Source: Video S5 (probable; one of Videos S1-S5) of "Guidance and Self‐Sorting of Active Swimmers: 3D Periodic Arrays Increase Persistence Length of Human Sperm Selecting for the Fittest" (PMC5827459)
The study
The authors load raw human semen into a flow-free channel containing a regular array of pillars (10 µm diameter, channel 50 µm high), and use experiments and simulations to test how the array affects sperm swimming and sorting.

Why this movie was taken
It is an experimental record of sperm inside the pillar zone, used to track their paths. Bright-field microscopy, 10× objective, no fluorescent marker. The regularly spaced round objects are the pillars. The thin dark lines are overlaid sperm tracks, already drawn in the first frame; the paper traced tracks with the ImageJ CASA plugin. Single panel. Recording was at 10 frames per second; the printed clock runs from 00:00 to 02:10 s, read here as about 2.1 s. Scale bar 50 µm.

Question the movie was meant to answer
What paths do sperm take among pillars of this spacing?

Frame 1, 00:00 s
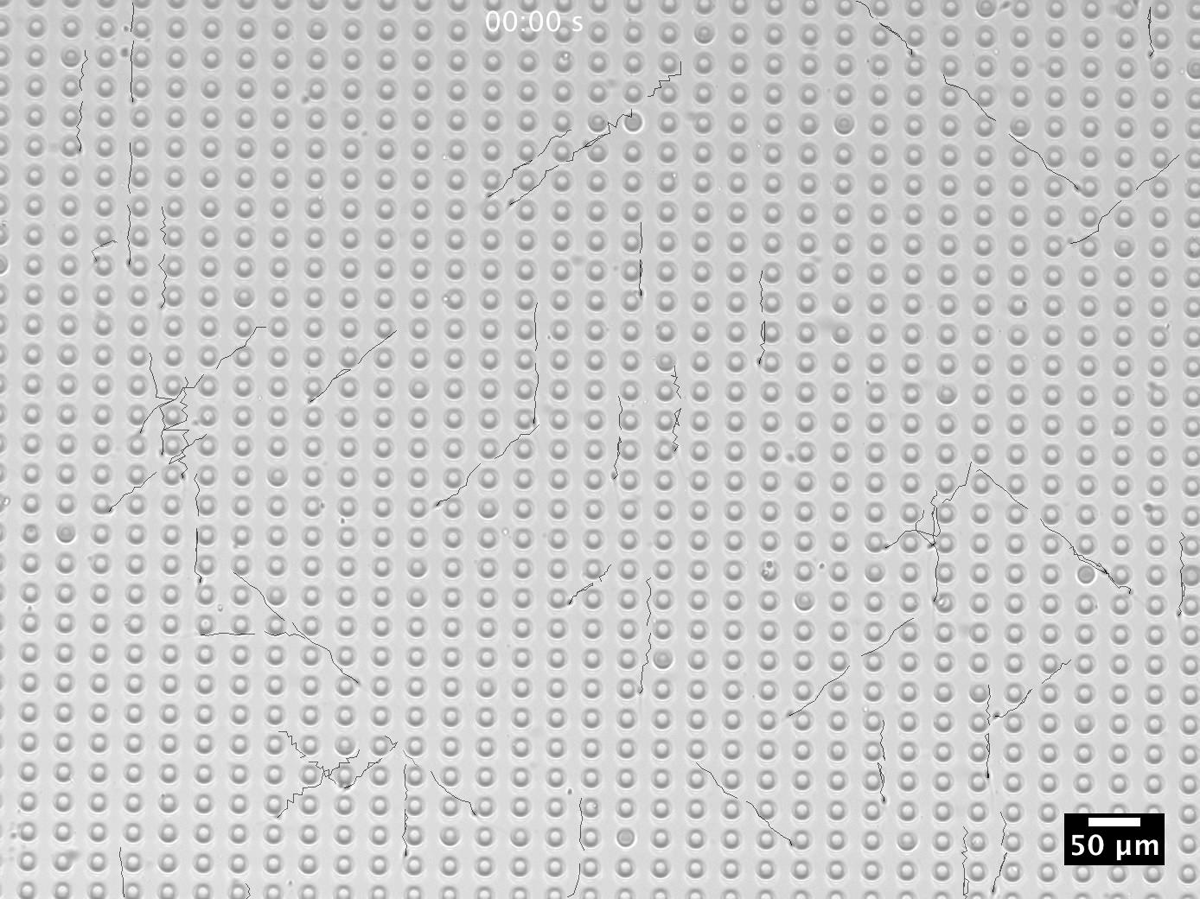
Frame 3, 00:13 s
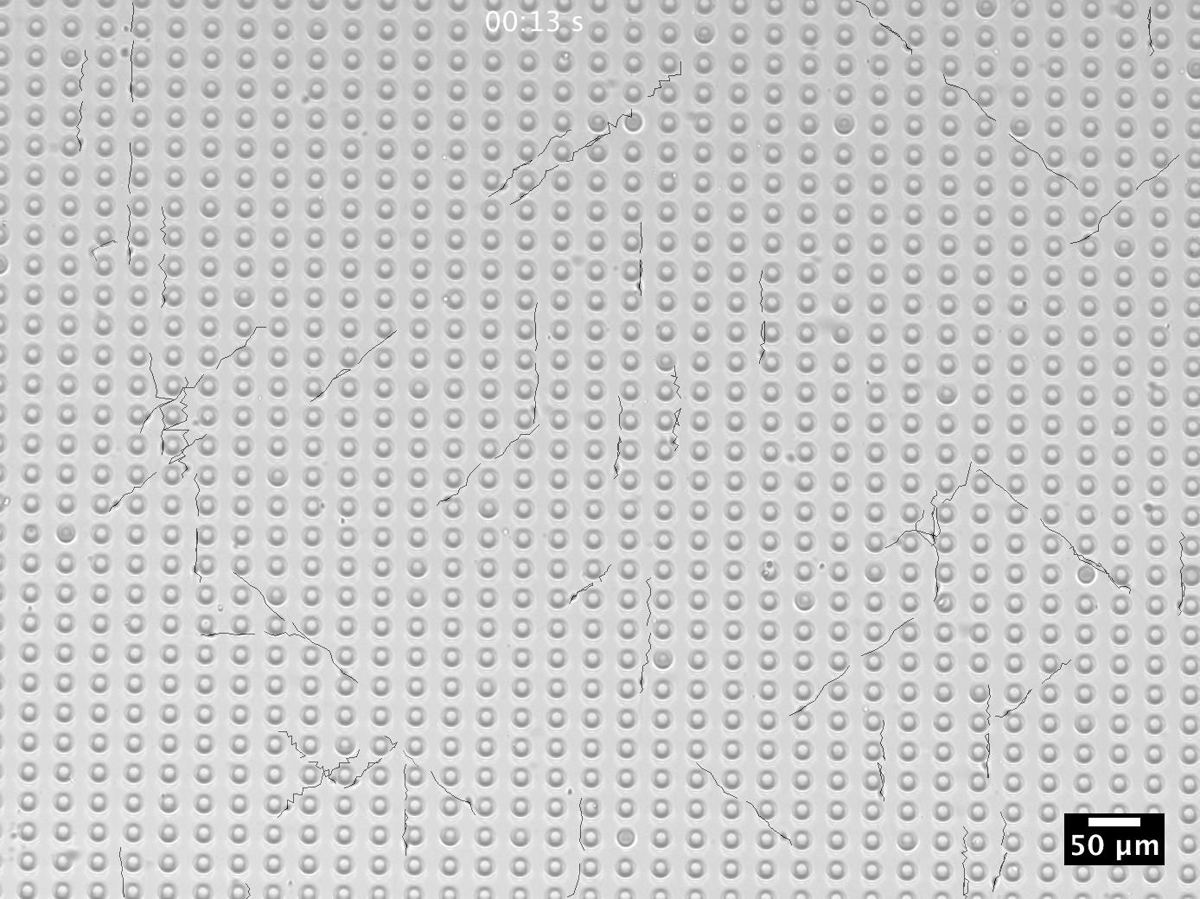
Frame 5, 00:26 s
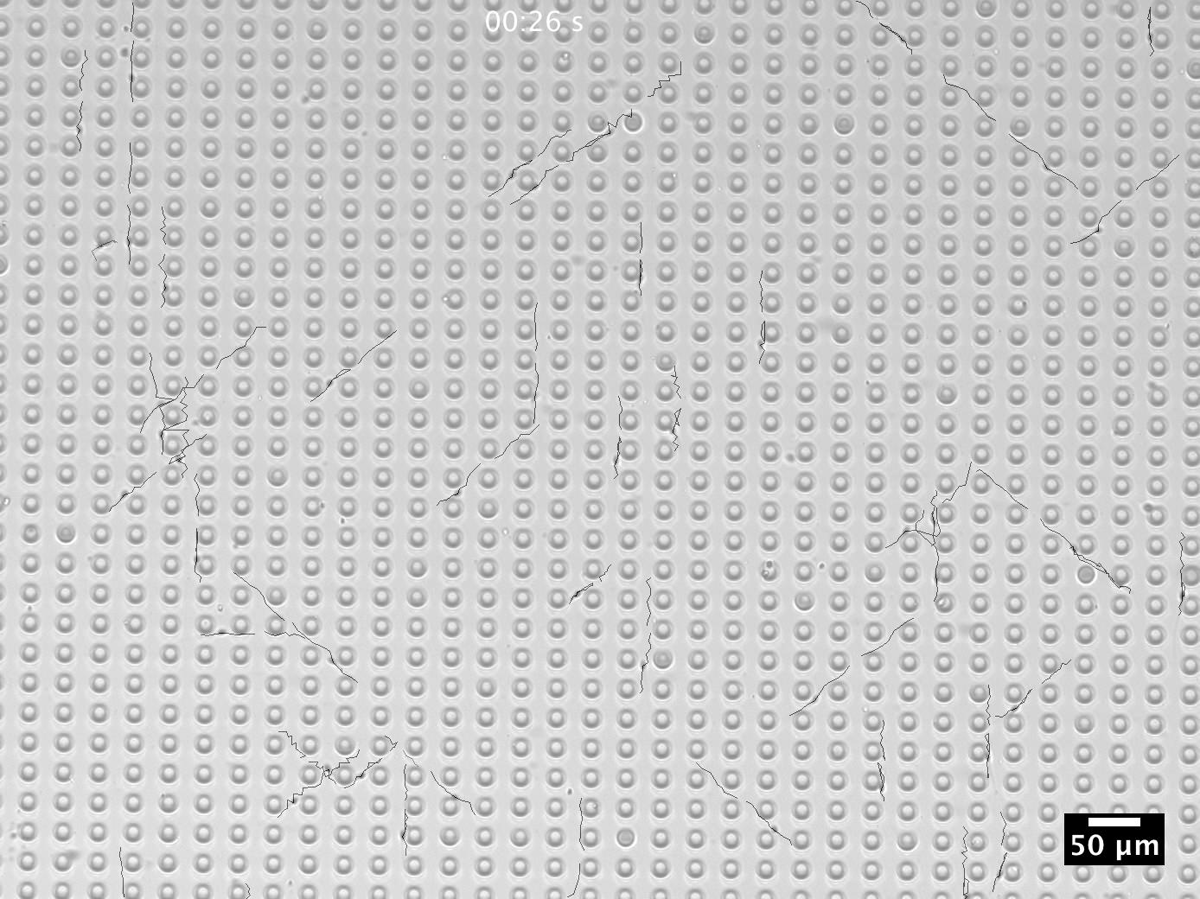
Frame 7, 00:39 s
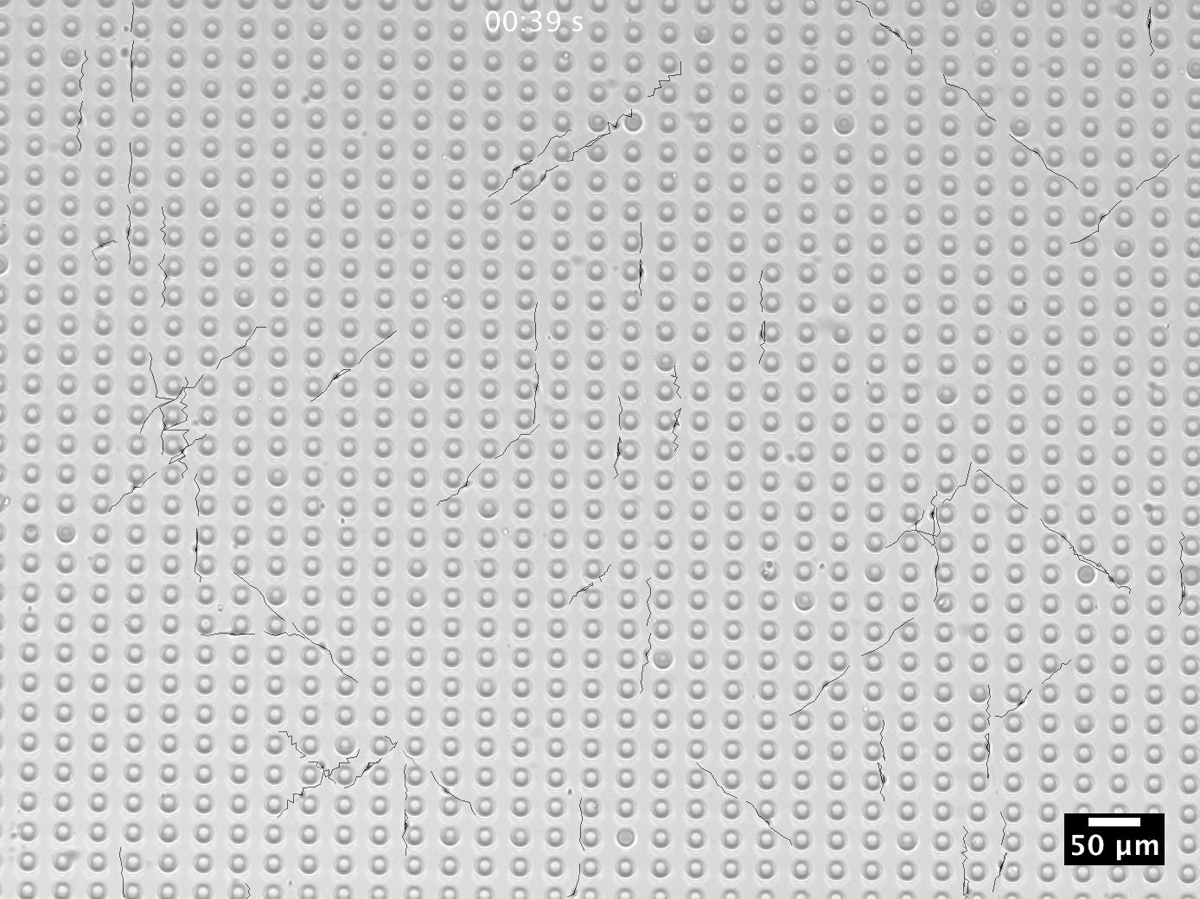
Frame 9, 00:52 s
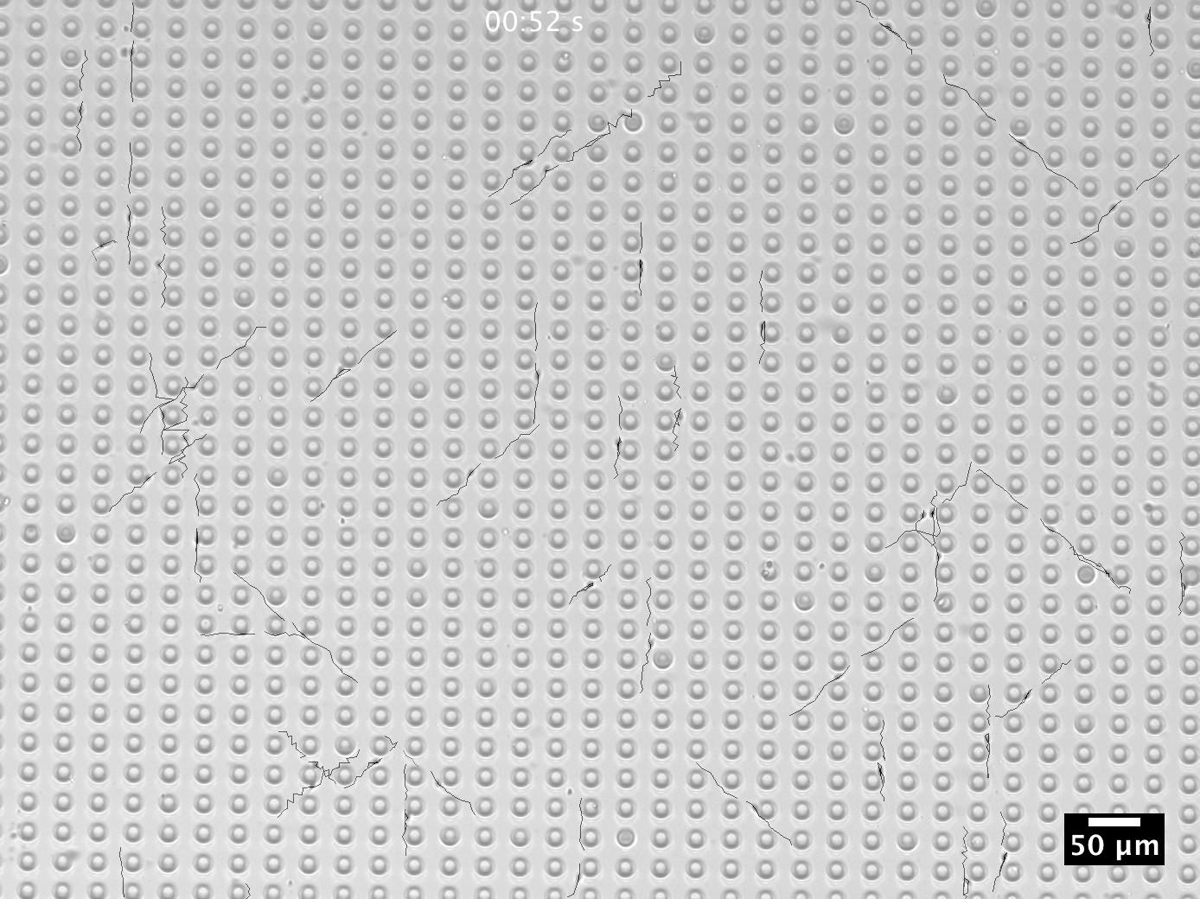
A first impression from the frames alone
Oblique sperm headings match the pillar lattice's own diagonal, as if the array permits a few discrete headings. Seen: oblique tracks of both mirror orientations run gap to gap near 40°, the angle set by this array's row and column pitch, with few intermediate headings between them and the columns. The two long close-up diagonals, judged by eye, bracket that angle. The earlier notes report that the median angle shifts with the lattice in companion movies. Established: surfaces steer sperm, but a 10 µm post offers little wall to follow. Inference: a flagellum longer than the pitch touches several posts at once and is stable only along open lattice directions, so the lattice would select headings rather than just deflect cells. The movie shows headings being kept, not acquired.

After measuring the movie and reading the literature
Sperm between pillars follow the grid's diagonals
In a movie of human sperm threading a grid of micropillars, 37 of 39 tracked swimmers moved along the grid's columns, rows or its own diagonals, and in a second grid shape the diagonal heading shifted from about 40° to 49° as the grid predicts.

Do sperm in a pillar grid take any heading, or only those the grid offers? The decisive tests (a rotated lattice, a pillar-free movie, cells filmed entering) are not in this data set, so cause stays inferred.

I tracked the moving heads rather than the drawn lines. In the main movie 39 cells moved more than 60 px, all nearly straight. Eighteen were oblique, median 39.8° (SD 1.8°), and 18/18 lay within 5° of this lattice's 40.3° diagonal. Twenty followed columns and one a row; intermediate angles were empty. In all, 37/39 lay within 6° of a lattice direction, against about 10 expected. The observation is confirmed.

The angle goes with the lattice. A second 22 × 26 array gives 40.6° (46/54 within 5°). The 30 × 26 array, diagonal 49.1°, gives 49.2° (23/23). A fixed 45° fails. The pillar ratio also shows the main movie is a 22 × 26 lattice, not 30 × 26 or the 18 × 26 its apparent label implies.

Several results cut the other way. In the 26 × 26 movie obliques are near chance (13/34), and 22 × 22 is intermediate (24/34). In both, many tracks pass over pillar outlines, which none does in main. Tracks that avoid the outlines follow the lattice more often (52/66 against 16/40 in 22 × 22), but lane-following itself avoids pillars, so this is only a partial control. Swimming above or below posts is my inference. Turning tracks barely favour lattice headings, and the two 22 × 26 movies differ slightly (p = 0.009).

The mechanism is open. Only columns, rows and first diagonals leave straight lanes wide enough for a head, yet row swimmers are almost absent (0/31 in 30 × 26, where row lanes are widest), so lane width alone is not enough. All column and oblique cells in main swim up the image, so entry direction probably matters. Diagonal cells run mid-lane, while column cells hug one pillar row, so a row of small posts acts as a wall. Multi-post tail contact is untested, because tails are not resolved, and no heading is seen being acquired.

The source paper partly has this: diagonal tracks (Figs 2a, 3a), simulated diagonals (Fig S1), a statement that spacing anisotropy influences direction, and a finite set of headings in its model. I found no measured heading distribution. Diagonal travel through posts is known for C. elegans (PMC2430527). What is left is a quantitative new case of a known kind.

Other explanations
1. Multi-post contact by the long flagellum (the reader's mechanism); untested. For: diagonal swimmers sit mid-lane (single peak), and a crude sliding point swimmer clusters less (33-57% within 6° in 22 × 26) than seen (37/39). Against: column swimmers hug one pillar row (two-peaked lane position), so a row of posts acts as a wall; mid-lane travel is also expected in any narrow lane. Simulation parameters were guessed. About 0.3.
2. Line-of-sight filtering: cells keep their own heading and only those along open lanes go straight for 60 px. For: lane arithmetic. Against: 39/39 main tracks were straight, but the 60 px threshold can hide deflected cells, so this is not excluded. About 0.3.
3. Headings set by the channel, inlet or chemistry. For: 38/38 column and oblique cells in main swim up the image, and row swimmers are scarce even where row lanes are widest; this probably explains the upward sense and missing rows. Against: the oblique angle shifts from 40° to 49° with the lattice, though no lattice was rotated. About 0.12 for the angle itself.
4. Tracking or drawing artefact. Against: raw heads were tracked, and the same tracker returns broad headings for crossing tracks. About 0.03.

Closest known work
Nearest overall is the source itself, PMC5827459 (opened): it draws and simulates diagonal travel and models finite headings. Left as new: only the measured heading distribution and its shift with lattice ratio.

PMC2430527 (passages opened): C. elegans in a square post array weave persistently along the diagonals, pushing on successive posts, at post spacings of 425-475 µm. Same: a long undulator travelling on lattice diagonals. Differs: worm; no shift of angle with lattice ratio in the passages read.

PMC10873462 (passages opened): simulations lock particles to 0/45/90° in a square lattice under imposed flow, with locking lost for persistent achiral particles. Differs: external flow, disks.

PMC13092526 (passages opened): long E. coli swim straighter than short ones in ordered pillars. Differs: bacteria; lattice heading angles not found in the passages read.

PMC6203773 (title and abstract only): Bacillus vortices in pillar arrays; different phenomenon.

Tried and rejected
First pillar detection found double peaks in main and s006 (1890 and 1258 against 1028 and 744 expected); redone with a larger minimum distance (956 and 693), and only those values are used for footprints.

Turn analysis to see headings acquired: 0 turns in main, 2 in s006; leg headings in s003, s004 and s005 only slightly above chance (29/72, 17/40, 29/76 against 22, 12, 24). No useful support.

Footprint-crossing cells as a pillar-free control: downgraded, because avoiding footprints and following a lane are not independent.

Point-swimmer simulation: steric sliding gives row, column and diagonal peaks, but it also predicts row peaks that the movies lack, and its parameters are guesses, so its shortfall cannot prove flagellar contact.

Fixed 45° heading: rejected.

